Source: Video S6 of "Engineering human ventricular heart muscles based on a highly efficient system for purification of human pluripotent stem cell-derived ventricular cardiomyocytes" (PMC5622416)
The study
The authors insert a neomycin-resistance or EGFP marker after the MYL2 gene in human pluripotent stem cells (H7 embryonic stem cells and an iPSC line), aiming to select ventricular cardiomyocytes after cardiac differentiation. They then seed selected cells onto pieces of decellularized rat heart matrix to try to build heart tissue in a dish.

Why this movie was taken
It is part of the functional testing of the constructs. It shows one construct made from about 75% selected human ventricular cardiomyocytes and 25% human umbilical cord mesenchymal cells, cultured in maturation medium, then plated on a gelatin-coated microelectrode array (60-channel recording system). The view is a single greyscale panel that appears to be transmitted light, with no fluorescent marker; the tissue is seen together with parts of the array. Which stem cell line was used is not stated, and no drug treatment is mentioned for this movie. Frame interval, duration and scale are not given.

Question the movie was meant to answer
Does the construct show any movement of its own on the array, and if so, where and with what timing?

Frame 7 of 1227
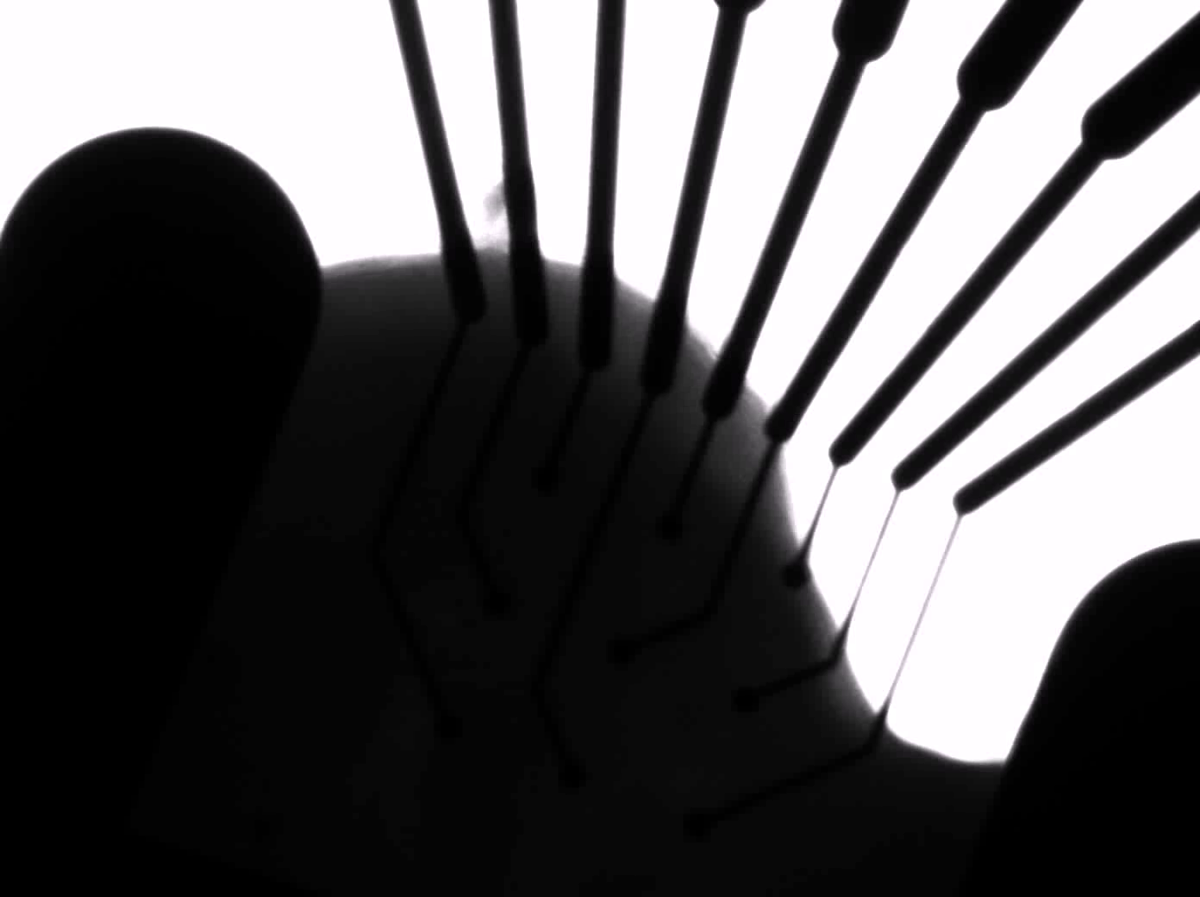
The construct is a small piece of engineered heart muscle: human ventricular cardiomyocytes, selected through the MYL2 locus, mixed with umbilical cord mesenchymal cells in a decellularized rat heart matrix. The myocytes should supply excitation and force; the mesenchymal cells probably support them and remodel the matrix, which gives everything something to pull on. Adult ventricular muscle normally waits for a pacemaker, but in other work stem-cell-derived ventricular myocytes often fire by themselves, because their weak inward-rectifier potassium current lets the membrane drift to threshold. Each action potential then admits calcium, triggers release from the sarcoplasmic reticulum and shortens the sarcomeres, while gap junctions can pass excitation from cell to cell. The movie asks whether these myocytes beat unprompted and are coupled well enough to move the tissue together.

For now the tissue is a thick, continuous mass, so dense that it blocks most of the light; only its thinner rim transmits some, and a wisp of matrix or cells protrudes from the upper margin. It lies across many electrodes, whose fixed tips and leads will reveal any displacement of its edge. The broad dark bars are probably a hold-down that restrains part of it. One frame cannot tell whether the muscle is relaxed, contracting or silent.

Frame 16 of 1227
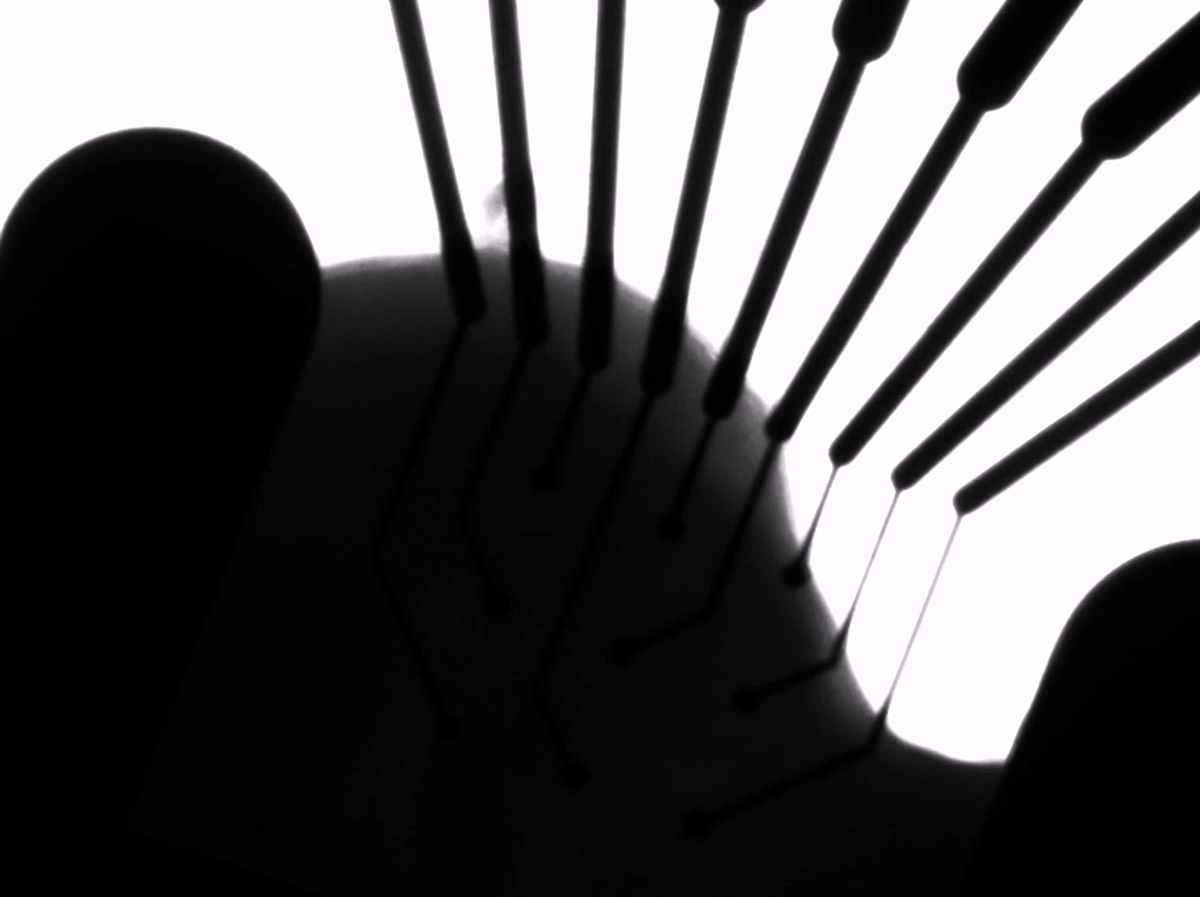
The muscle tells us nothing new in this interval, because the recording repeats a single exposure: the rim, the wisp and the free flank keep exactly the same places against the fixed electrode leads. The stillness belongs to the recording and is not evidence that the tissue is at rest.

The outline could be that of myocytes between beats, with cytosolic calcium low, few cross-bridges pulling and pacemaking cells drifting slowly toward threshold. It could equally be tissue caught partway through a contraction, since the true resting outline has not been identified. Even in fresh pictures a weak or local contraction deep in this opaque mass, or one held back by stiff matrix, might never reach the edge. For now this is an outline for comparison, no more.

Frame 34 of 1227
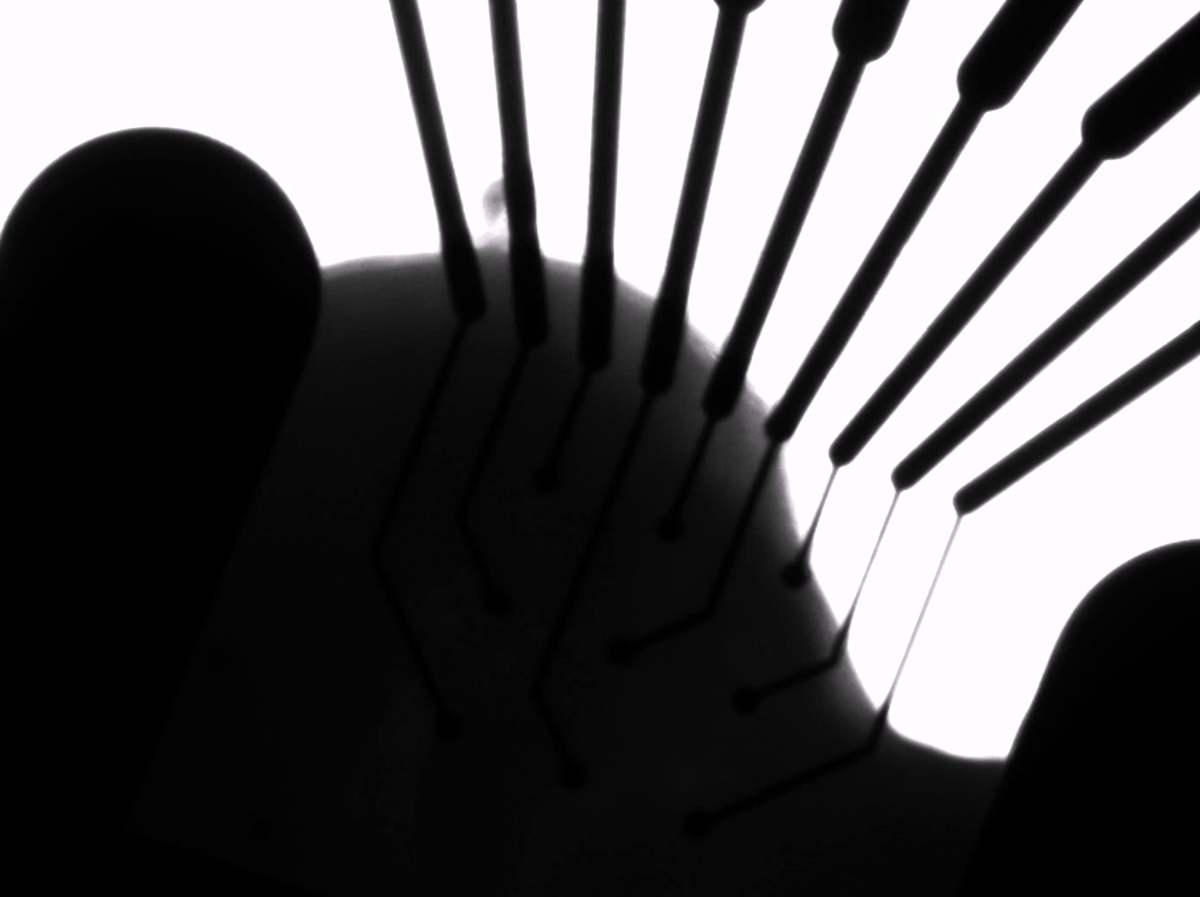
The muscle moves, and most strongly at its lower edges. The concave margin by the far hold-down advances into the open space and the free flank pushes outward across its leads, while the left part of the upper margin hardly shifts and the wisp slips slightly back out from behind its electrode lead. The rim near the concave margin also loses some of its grain, although the electrodes stay sharp and still, so this is tissue moving or lifting rather than a stage shift or a change of focus.

Probably coupled myocytes are changing tension and the matrix carries the strain to the compliant edges. Fluid tugging on the wisp alone would not move the concave margin and flank. The edges do not all change together: the lower ones go outward while the wisp begins to come back, as might happen if different parts of the tissue shorten at different times. Whether the lower edges are being pulled by shortening or released by relaxation needs a return to judge, and the whole change arrives between one exposure and the next, so its speed is unknown.

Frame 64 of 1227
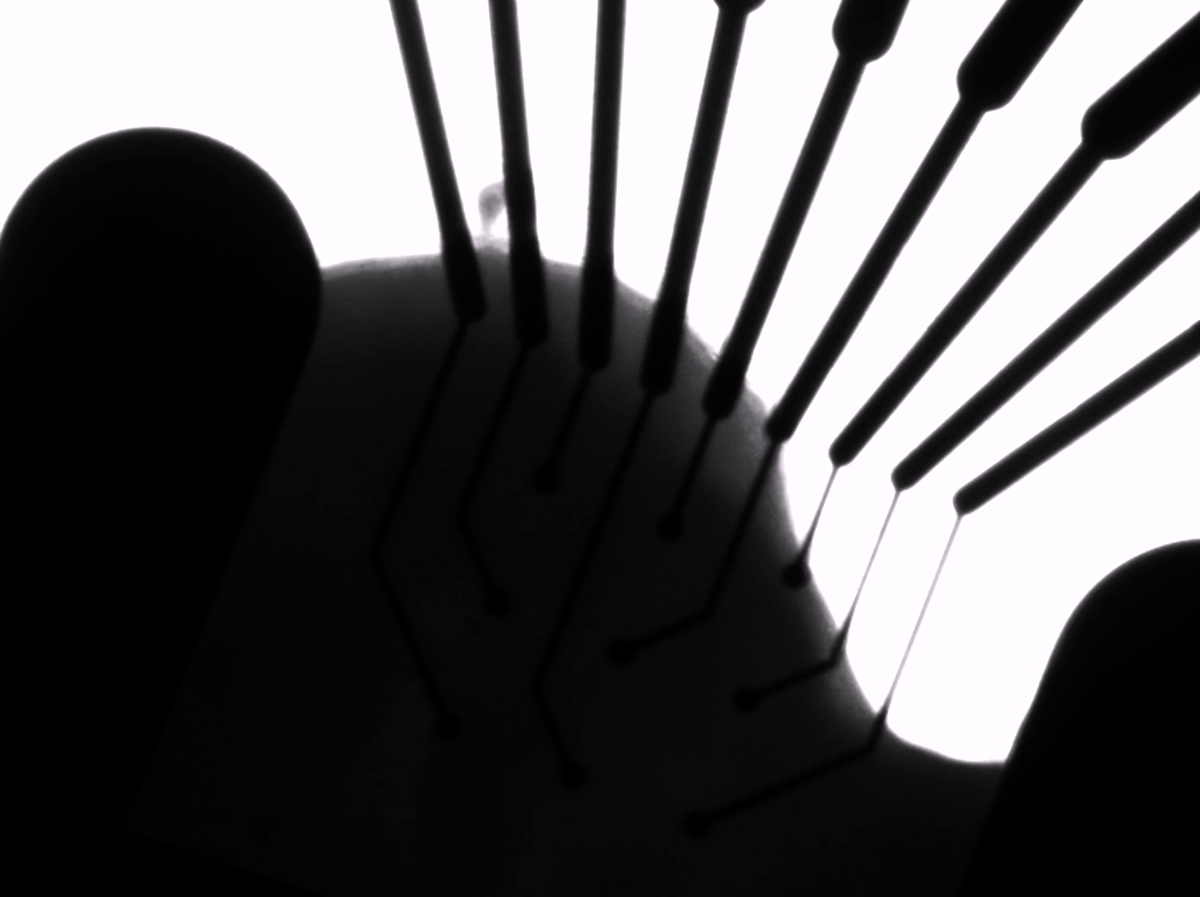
The muscle completes its first visible rise and return. The concave margin, which had advanced by frame 34, draws back nearly to where it began; the free flank moves inward by a similar amount, the upper margin sinks back, and the wisp slides fully out on its narrow stalk. The rim regains its grain. An outward movement followed by return at separated edges is much better explained by a contraction and relaxation than by settling or by fluid moving the wisp.

The beat was probably already under way when the movie opened. Compared with the present outline, the first picture had the wisp and the upper margin displaced but the concave margin and lower flank almost in place; only in the next picture did those lower edges go out. So shortening seems to have reached the upper margin first, either because excitation spread from that side or because the lower tissue was slower to be pulled. As calcium is cleared and cross-bridges detach, matrix and titin probably restore length. Whether the tissue repeats this is not yet known.

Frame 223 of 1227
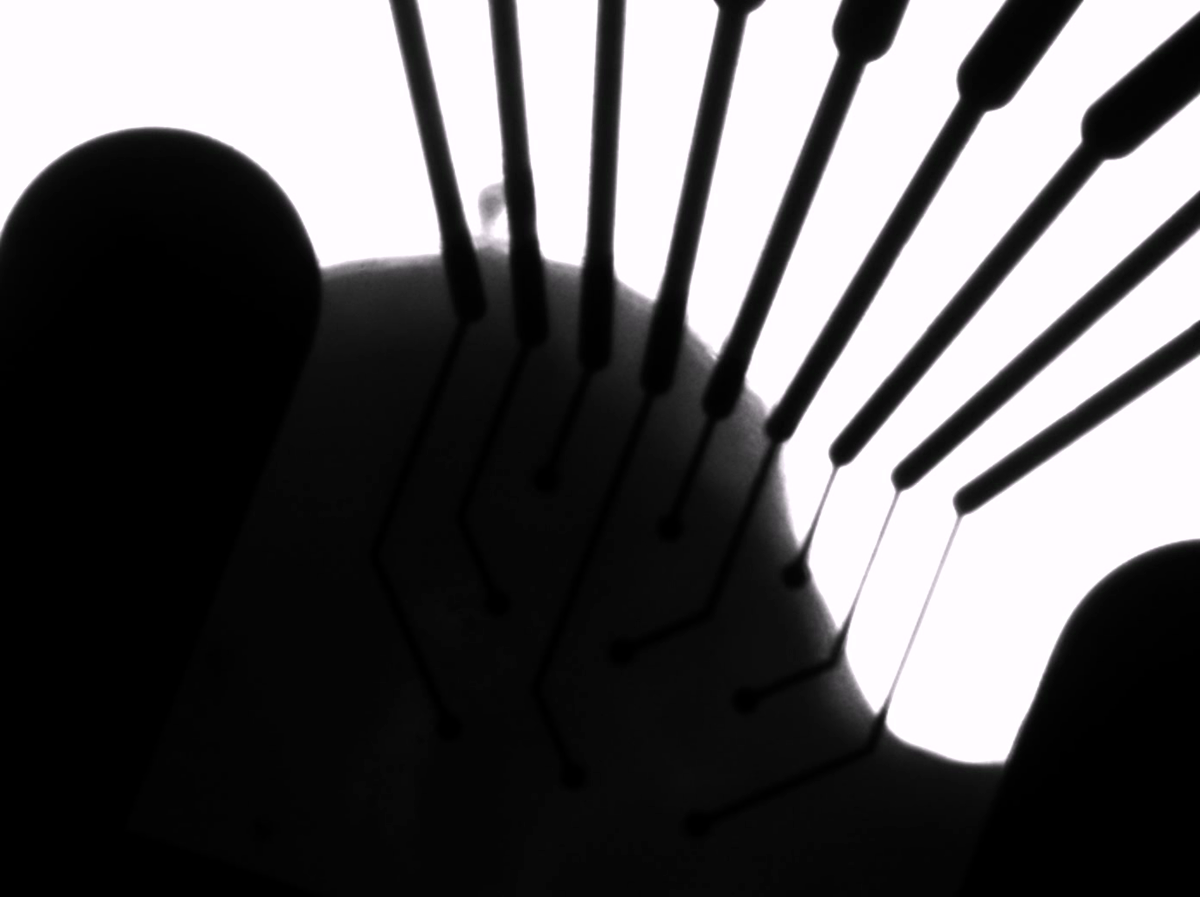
The muscle finishes a slow relaxation and makes no further beat. The wisp keeps its exposed stalk, while the concave margin and the flank creep inward by ever smaller steps; at frame 64 the concave margin still held about a fifth of the displacement seen at frame 34, and by frame 223 almost none. The present outline is therefore the relaxed one, with calcium probably back in the sarcoplasmic reticulum and few cross-bridges attached. The slow last part may be viscous recoil of the matrix or slow calcium removal, which outline cannot separate.

Each exposure is held for about 31 frames, so the tissue is sampled only a handful of times here and a twitch could in principle fall between samples. A beat like the first would, however, leave its own slow tail, and the steady decline of the margin is never interrupted. Only a weaker or very local twitch is likely to have escaped.

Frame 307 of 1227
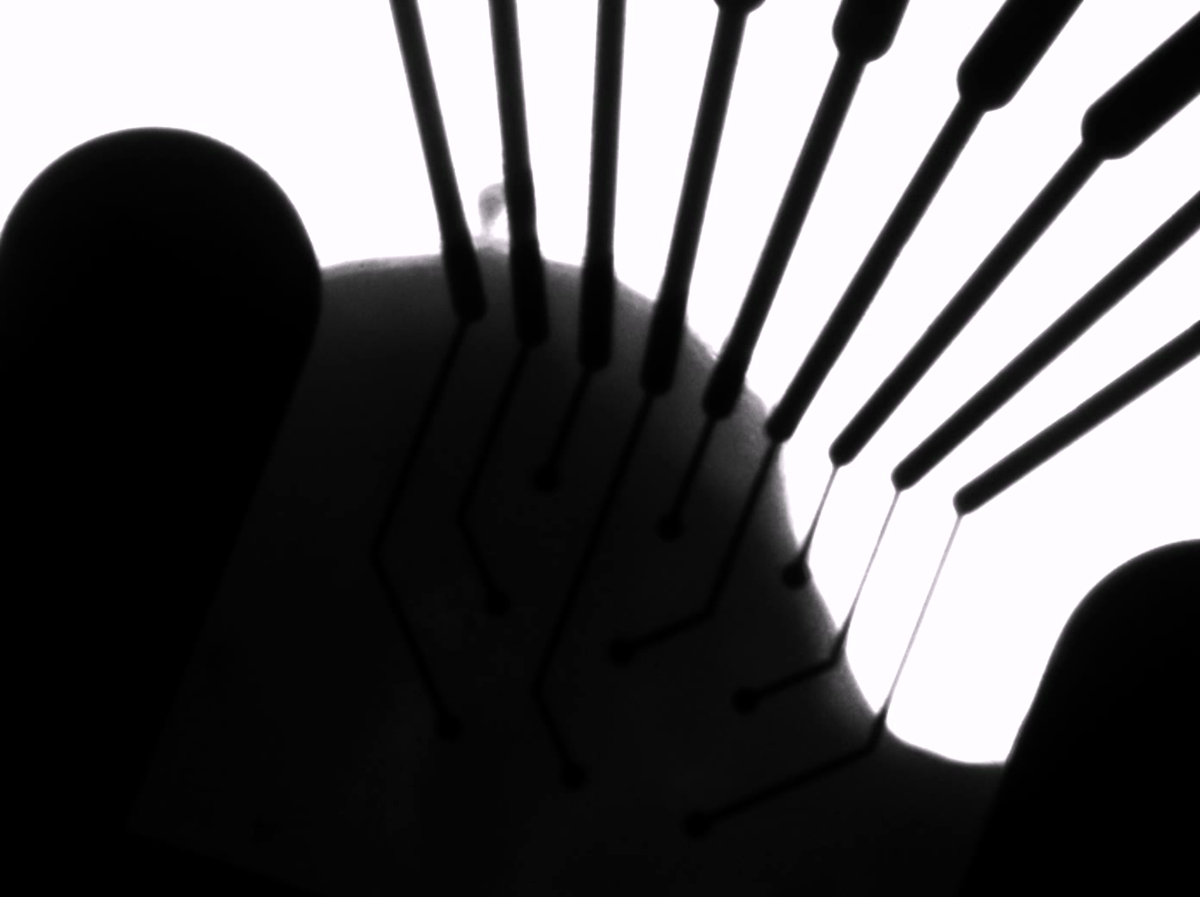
The muscle is at rest: the wisp stands on the same exposed stalk, and the flank and the concave margin by the far hold-down keep their crossings with the electrode leads. The slow inward creep that followed the first beat has stopped, so this outline is probably the tissue's true relaxed length, set by passive tension in the matrix and resting cells.

The myocytes are probably in diastole, with pacemaking cells drifting toward threshold. Slow spontaneous firing would leave long pauses like this, but so would tissue that beat once after handling and then fell silent, and outline alone cannot tell those apart. A second contraction is needed before the first can be called part of a rhythm.

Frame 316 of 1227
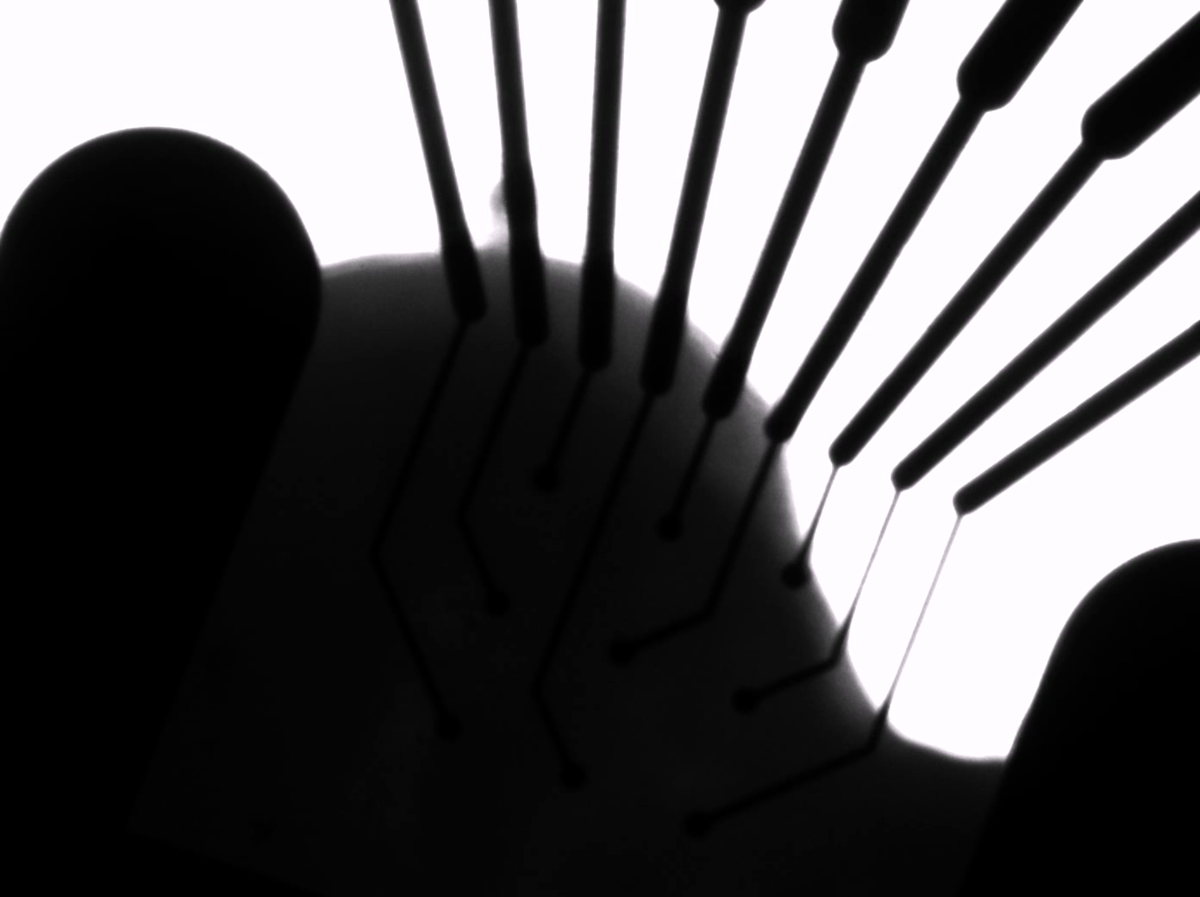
The muscle contracts again after a long rest. In the first exposure after the pause the wisp has swung along the upper margin toward the free flank and behind its electrode lead, the upper margin and flank have moved outward, and the concave margin by the far hold-down has advanced into the open space. The rim loses much of its grain while electrodes and hold-downs stay sharp, so the tissue itself is moving or lifting.

Most likely the myocytes fired together: calcium entry triggered sarcoplasmic reticulum release and sarcomeres shortened. All the free edges shift in much the same direction, which fits the visible mass being displaced by shortening in tissue out of view or under the hold-downs; thickening at nearly constant volume could add to it. The upper margin and wisp have gone further than in the opening beat, the concave margin less, so this exposure probably catches an earlier stage, with the upper margin again ahead. The edges appear together only to within one exposure interval, so coupling is likely but conduction cannot be timed.

Roughly 280 to 310 frames separate this from the two displaced pictures of the opening beat. The origin remains hidden.

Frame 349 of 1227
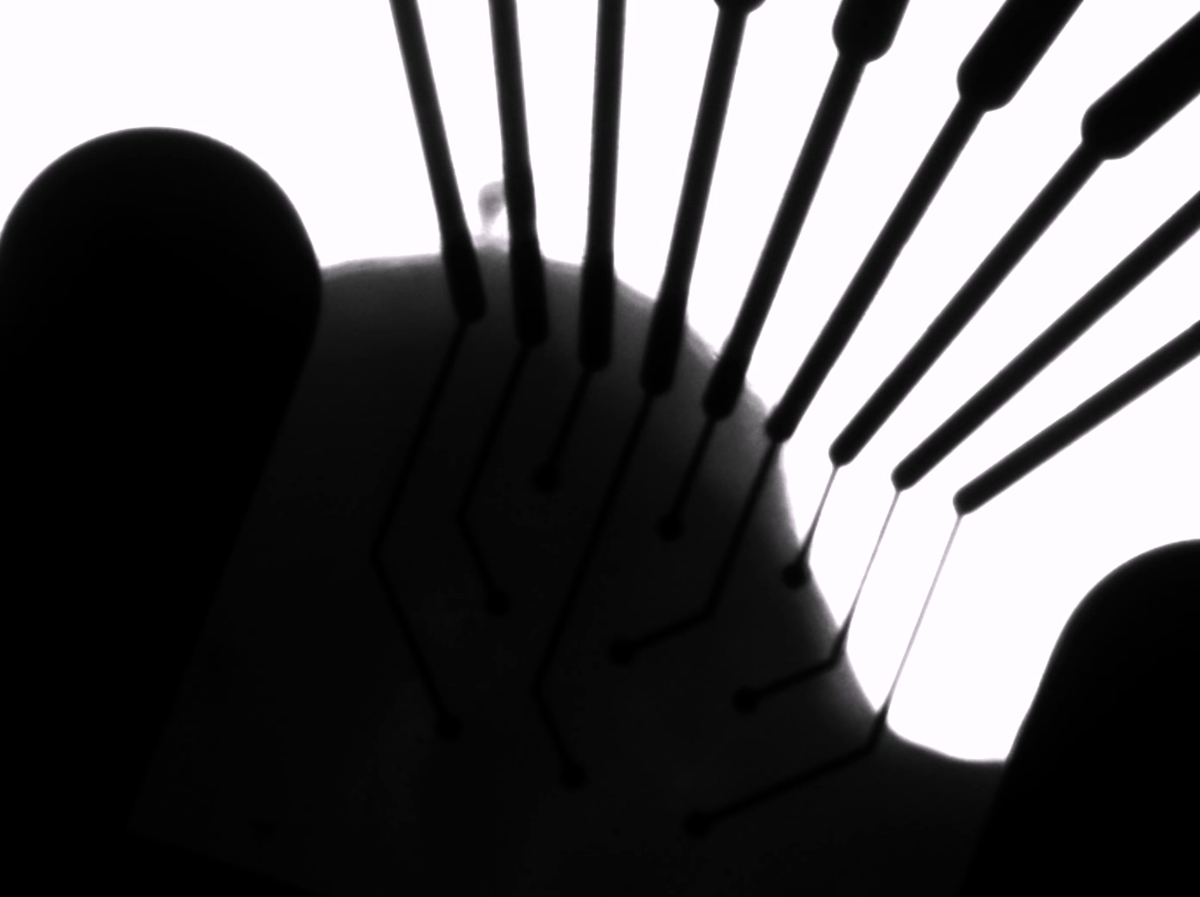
The muscle is relaxing, but not evenly. The wisp is back out on its stalk and the upper margin has recovered most of its displacement, whereas the flank is only partly back and the concave margin by the far hold-down has returned by only about a third. The rim has regained part of its grain. As the membrane repolarizes, the sarcoplasmic reticulum pump and sodium-calcium exchange probably clear cytosolic calcium, cross-bridges detach, and stretched matrix and titin begin to restore length.

The upper margin therefore leads the return as it seemed to lead the contraction. Later activation of the lower tissue would explain both; so would softer or more viscous tissue there that follows a pull slowly. The concave margin may also have gone further out between the two exposures, so the fraction recovered is a minimum.

The contracted exposure is simply repeated until this one replaces it, so the movie gives no measure of how long tension was held. Even so, movement out and partly back at the same edges makes a contraction much more likely than settling or focus drift.

